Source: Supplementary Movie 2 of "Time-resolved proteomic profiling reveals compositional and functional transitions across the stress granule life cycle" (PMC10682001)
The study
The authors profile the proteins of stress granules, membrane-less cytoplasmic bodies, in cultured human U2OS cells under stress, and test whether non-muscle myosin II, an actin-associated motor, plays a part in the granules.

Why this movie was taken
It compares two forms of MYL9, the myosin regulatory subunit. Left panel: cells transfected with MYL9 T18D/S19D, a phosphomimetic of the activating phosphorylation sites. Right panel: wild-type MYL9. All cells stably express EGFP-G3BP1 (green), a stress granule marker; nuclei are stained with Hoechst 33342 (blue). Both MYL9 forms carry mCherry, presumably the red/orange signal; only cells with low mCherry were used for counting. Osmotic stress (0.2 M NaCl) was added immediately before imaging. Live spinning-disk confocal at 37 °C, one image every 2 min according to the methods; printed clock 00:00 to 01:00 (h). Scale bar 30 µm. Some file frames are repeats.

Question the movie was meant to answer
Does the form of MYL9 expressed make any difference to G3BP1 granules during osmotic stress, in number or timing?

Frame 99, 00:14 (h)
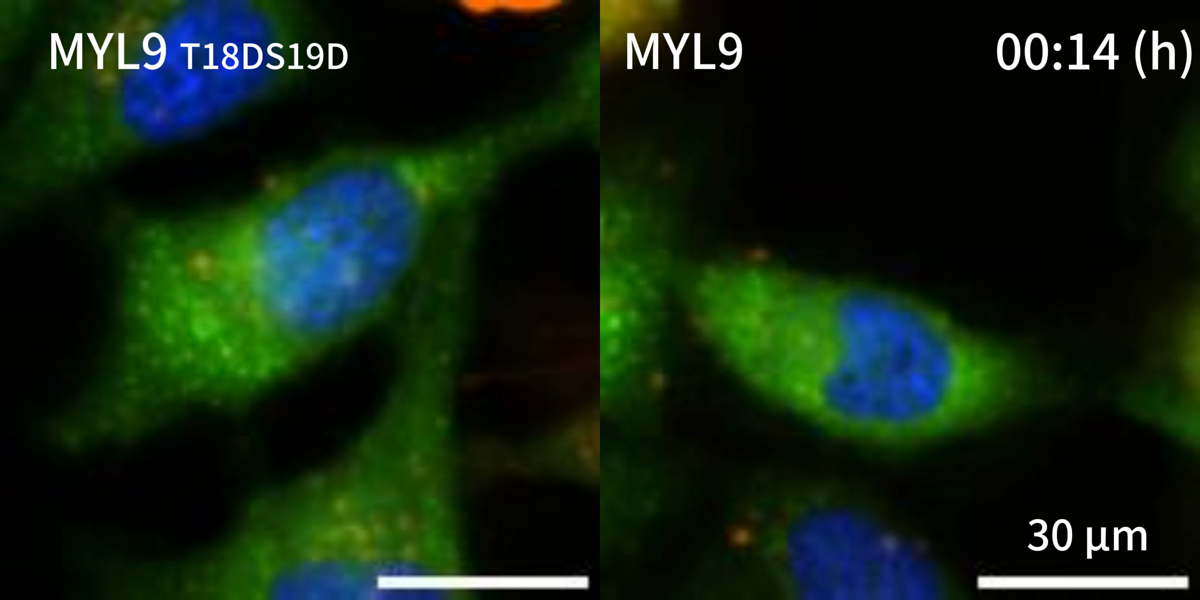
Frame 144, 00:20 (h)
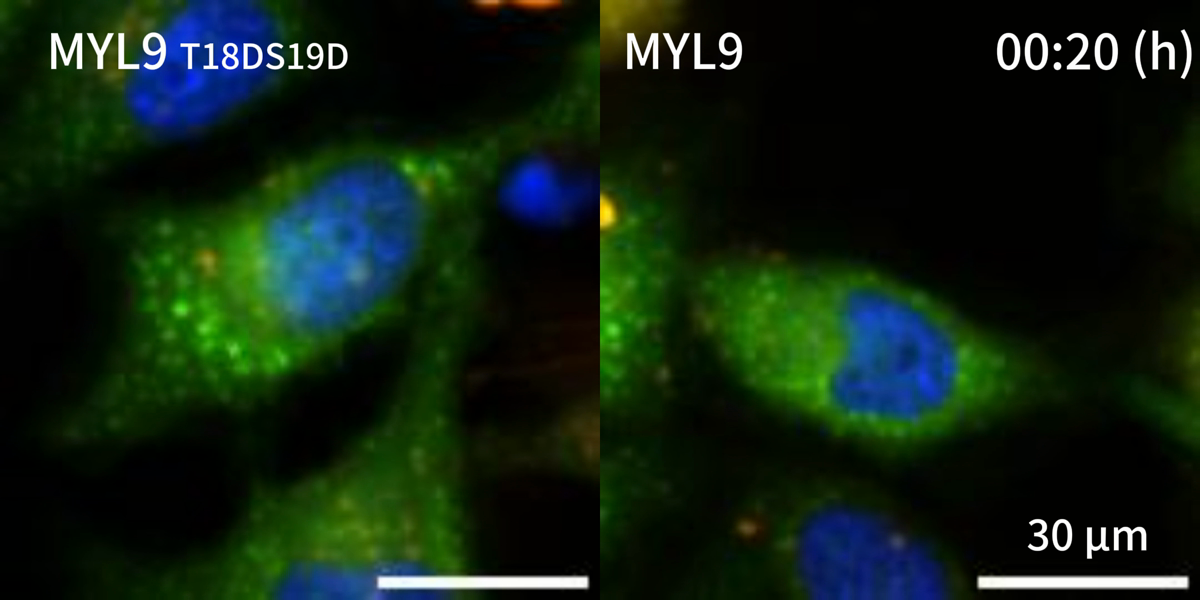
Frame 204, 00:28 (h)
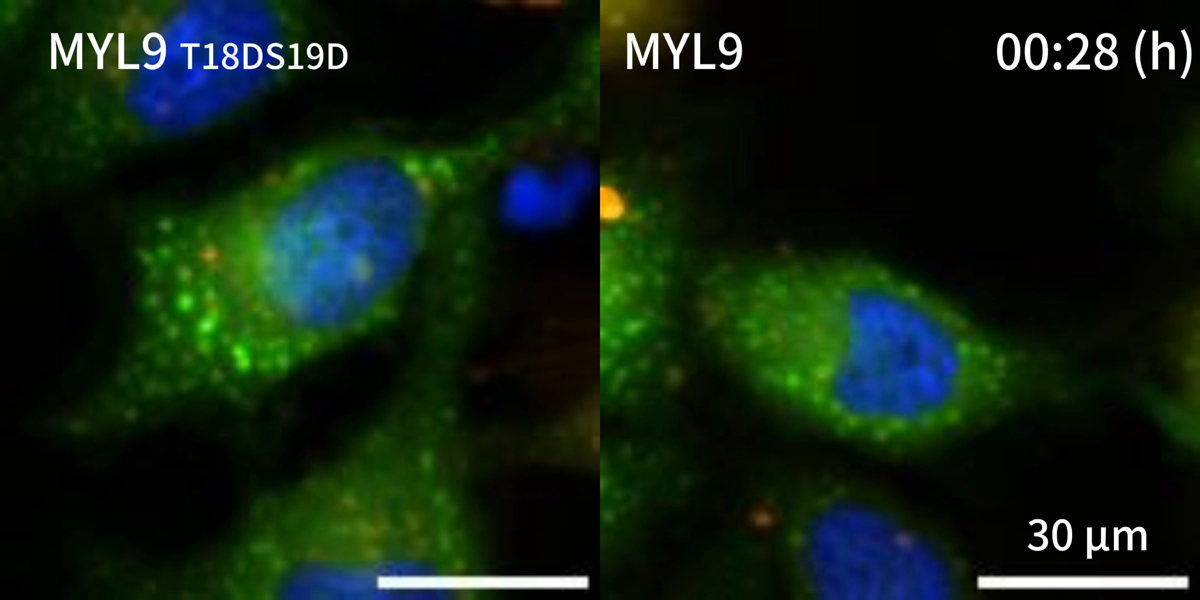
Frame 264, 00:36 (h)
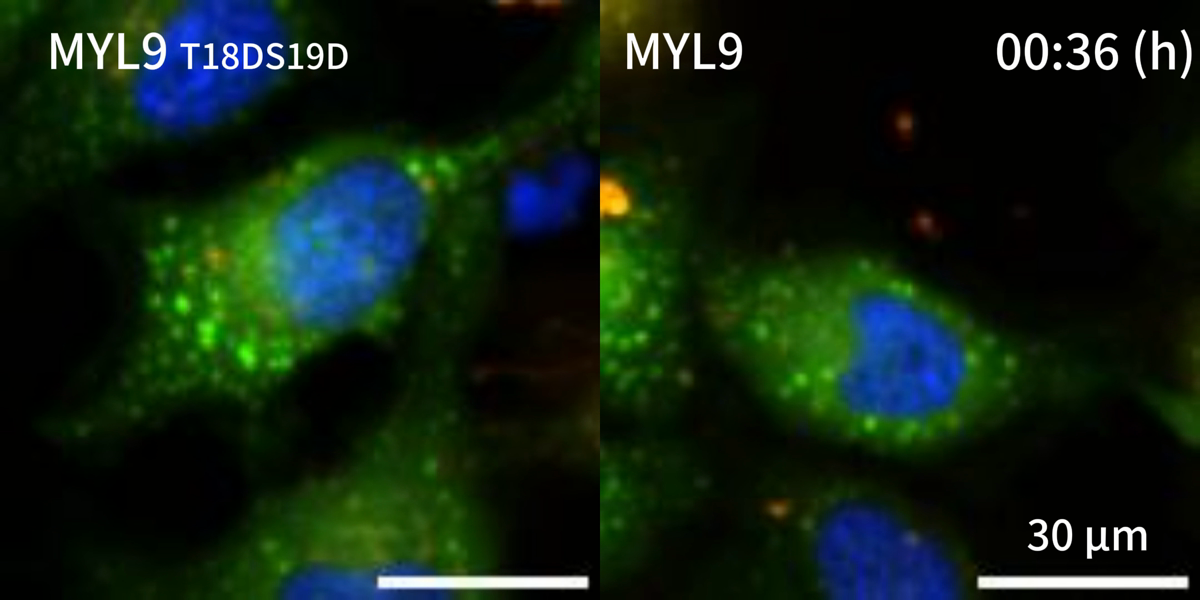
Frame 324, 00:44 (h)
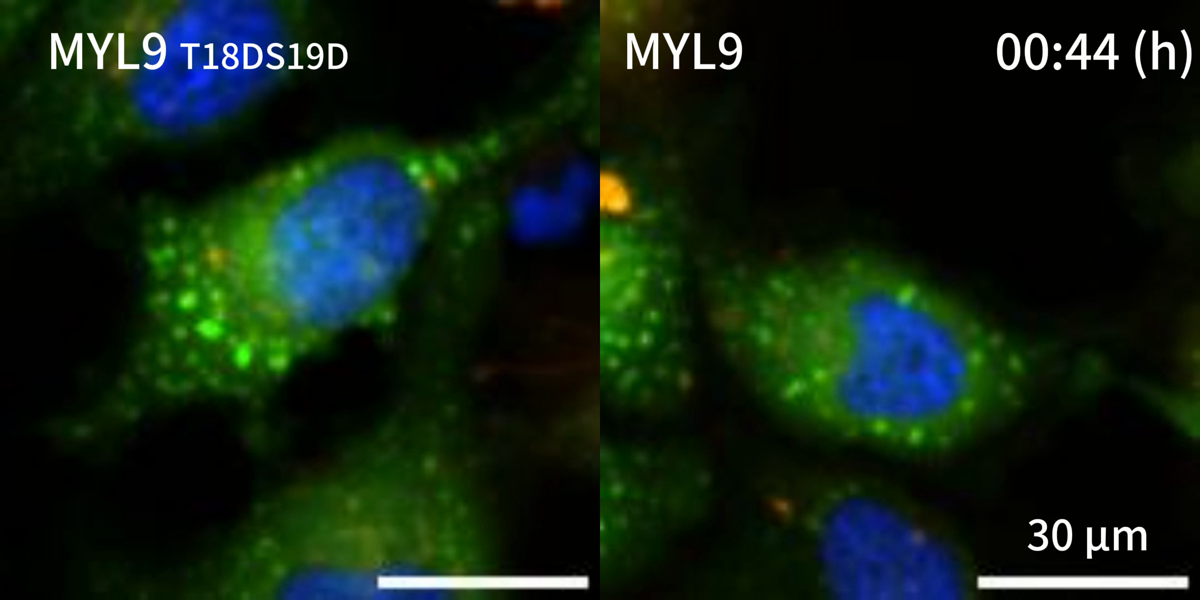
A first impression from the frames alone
A local nucleation site in the wild-type cell may start by about 00:12 and coarsen into one compact body. In the close-ups the wild-type cell already shows a few EGFP-G3BP1 spots at its lower margin by 00:12–00:14, when the rest of its cytoplasm is still diffuse. The same place holds the brightest band at 00:18–00:22, a short row of granules near 00:30, a tight group near 00:44–00:52 and one compact oblong body at 00:58–01:00. This revises my notes in two ways. Local onset may nearly match the phosphomimetic cell, so the six-minute lag would describe spread through the cell rather than first nucleation. The wild-type cell also probably coarsens by merging, so coalescence is not special to T18D/S19D. Inference: one subregion, perhaps rich in mRNA, ER or cortical actin, reaches threshold first. The earliest spots are close to the image noise, and a thin margin gives better contrast than the thick cell centre.

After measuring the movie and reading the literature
First granules appear in several places, not one
In one salt-shocked human cell carrying normal MYL9, stress granules appear beside a dent in the nucleus by about 12 minutes, but other parts of the same cell start as early, and one pair of granules there later draws together, as the paper already reports for ordinary cells.

Two things the claim needs are missing: depth sections and markers for ER, RNA or actin. A third, whether the notch really starts first, could be tested and came out against it.

Salt stress makes G3BP1 gather into granules. The first reader proposed that one wild-type MYL9 cell begins beside its nuclear notch by about 12 minutes, and that granules there later merge.

The early spots exist. The movie holds 31 distinct images at 2-minute intervals. With the cell aligned on its nucleus, two spots appear at the notch at 12 minutes and one recurs through 20 minutes. They rank first and joint second among persistent spots at that time, although rim and puncta elsewhere show equal contrast earlier.

The notch does not clearly lead. When 50 small windows are each compared with their own baseline, 1 of 8 notch windows starts at 12 minutes and the rest at 14-22. Two windows outside the notch box, one bordering the site and one in the left cytoplasm, start at 10 minutes, and 11 windows start at 14. In Movie 1, near-nucleus texture rises slightly ahead of the periphery in 3 of 4 DMSO-side nuclei, so a weak perinuclear bias remains possible, but no single site stands out.

The reader's point about lag holds for this pair of cells. By 12 minutes 3 of 50 wild-type windows have started, against 24 of 52 in the T18D/S19D cell; half have started by about 20 and 14 minutes. A lag near six minutes thus describes spread through the cell, while the first visible windows differ by about 2 minutes or less. These are two cells. The paper's 30-cell curves give a 2.4-minute difference in inflection and a larger one in final number.

One approach event was measured. A granule and its satellite, 2.2-3.1 µm apart at 30-40 minutes, are 1.7 µm apart at 42 minutes, with summed signal 25.7k and 26.1k; that sum varies by about 20% beforehand and rises later. The body is nearly round at 56 minutes but oblong again at 58-60, and another granule nearer the notch stays separate. Contact is likely; fusion is not proven. The whole-cell spot count does not fall after its plateau, so this is not evidence for coarsening across the cell.

The paper already reports fusion without the phosphomimetic, in 46 of 50 DMSO regions under the same stress, and coarsening by fusion is established under other stresses. The finding is ordinary.

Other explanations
1. A specialised nucleation site at the notch. For: persistent early spots, site occupied to 60 min. Against: 7 of 8 notch windows start at 14-22 min, two windows outside the box start at 10 min; 1 cell, no marker. 8%.
2. General perinuclear bias, by biology or geometry. For: 3 of 4 DMSO-side nuclei in Movie 1, small effect. Against: rings mix neighbouring cells; early left-cytoplasm window at (762,358) in the WT cell. 25%; may coexist with multi-site onset.
3. Noise or compression for the 12-min spots. For: similar contrast elsewhere before 10 min. Against: recurrence over five images. 10%.
4. Overlap in one optical plane instead of merging. For: fit keeps two centres 10-12 px apart at 42-54 min; oblong again at 58-60 min. Against: near-round at 56 min. 35%.
5. Growth from the dilute pool. For: fitted total rises at 52-60 min; whole-cell peak count does not fall after its plateau. Against: no rise at the 40-42 min contact. Probably also acts.

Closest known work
Nearest: PMC10682001 (source, passages opened): fusion of granules in control cells under the same stress. Left as new: only that one pair in one WT-MYL9 cell also comes together, which is a minor extension.
PMC4482703 (passages opened): arsenite, HeLa, TIA1; no location preference at the start, number later falls by fusion, perinuclear gathering. Differs in stress and marker.
PMC3132543 (review, passages opened): small foci coalesce while moving to the perinuclear region on microtubules.
PMC3216988 (passages opened): small granules form throughout the cytoplasm, then coalesce near the nucleus; arsenite and darinaparsin.
PMC12262303 (preprint, passages opened): hyperosmotic DCP1A condensates in U2OS are ER-tethered; a possible cause of a stable site, untested here.
PMC10088059 (passages opened): ER contacts mark where stress granules divide; a lead only.

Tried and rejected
Automatic two-into-one tracking: 15 candidates in the WT cell and 25 in the T18D/S19D cell, but it missed the visible 40-42 min event, so these counts are not used. Whole-cell peak count: stays 33-46 in the WT cell from 18 to 60 min and 40-50 in the other from 22 min, which goes against coarsening of the whole cell by number; only the left sector falls, 30 to 16. Red channel: mirrors green detail, not interpretable. First registration discarded, probably pinned by the fixed label. Neighbour cells in the main movie: boxes cross edges and were unregistered; by eye the left-edge neighbour in the WT panel is granular at 12 min, MYL9 level unknown. Lower-rim onset by peak contrast: the thin rim scores before 10 min. Movie 1 ring comparison is crude.

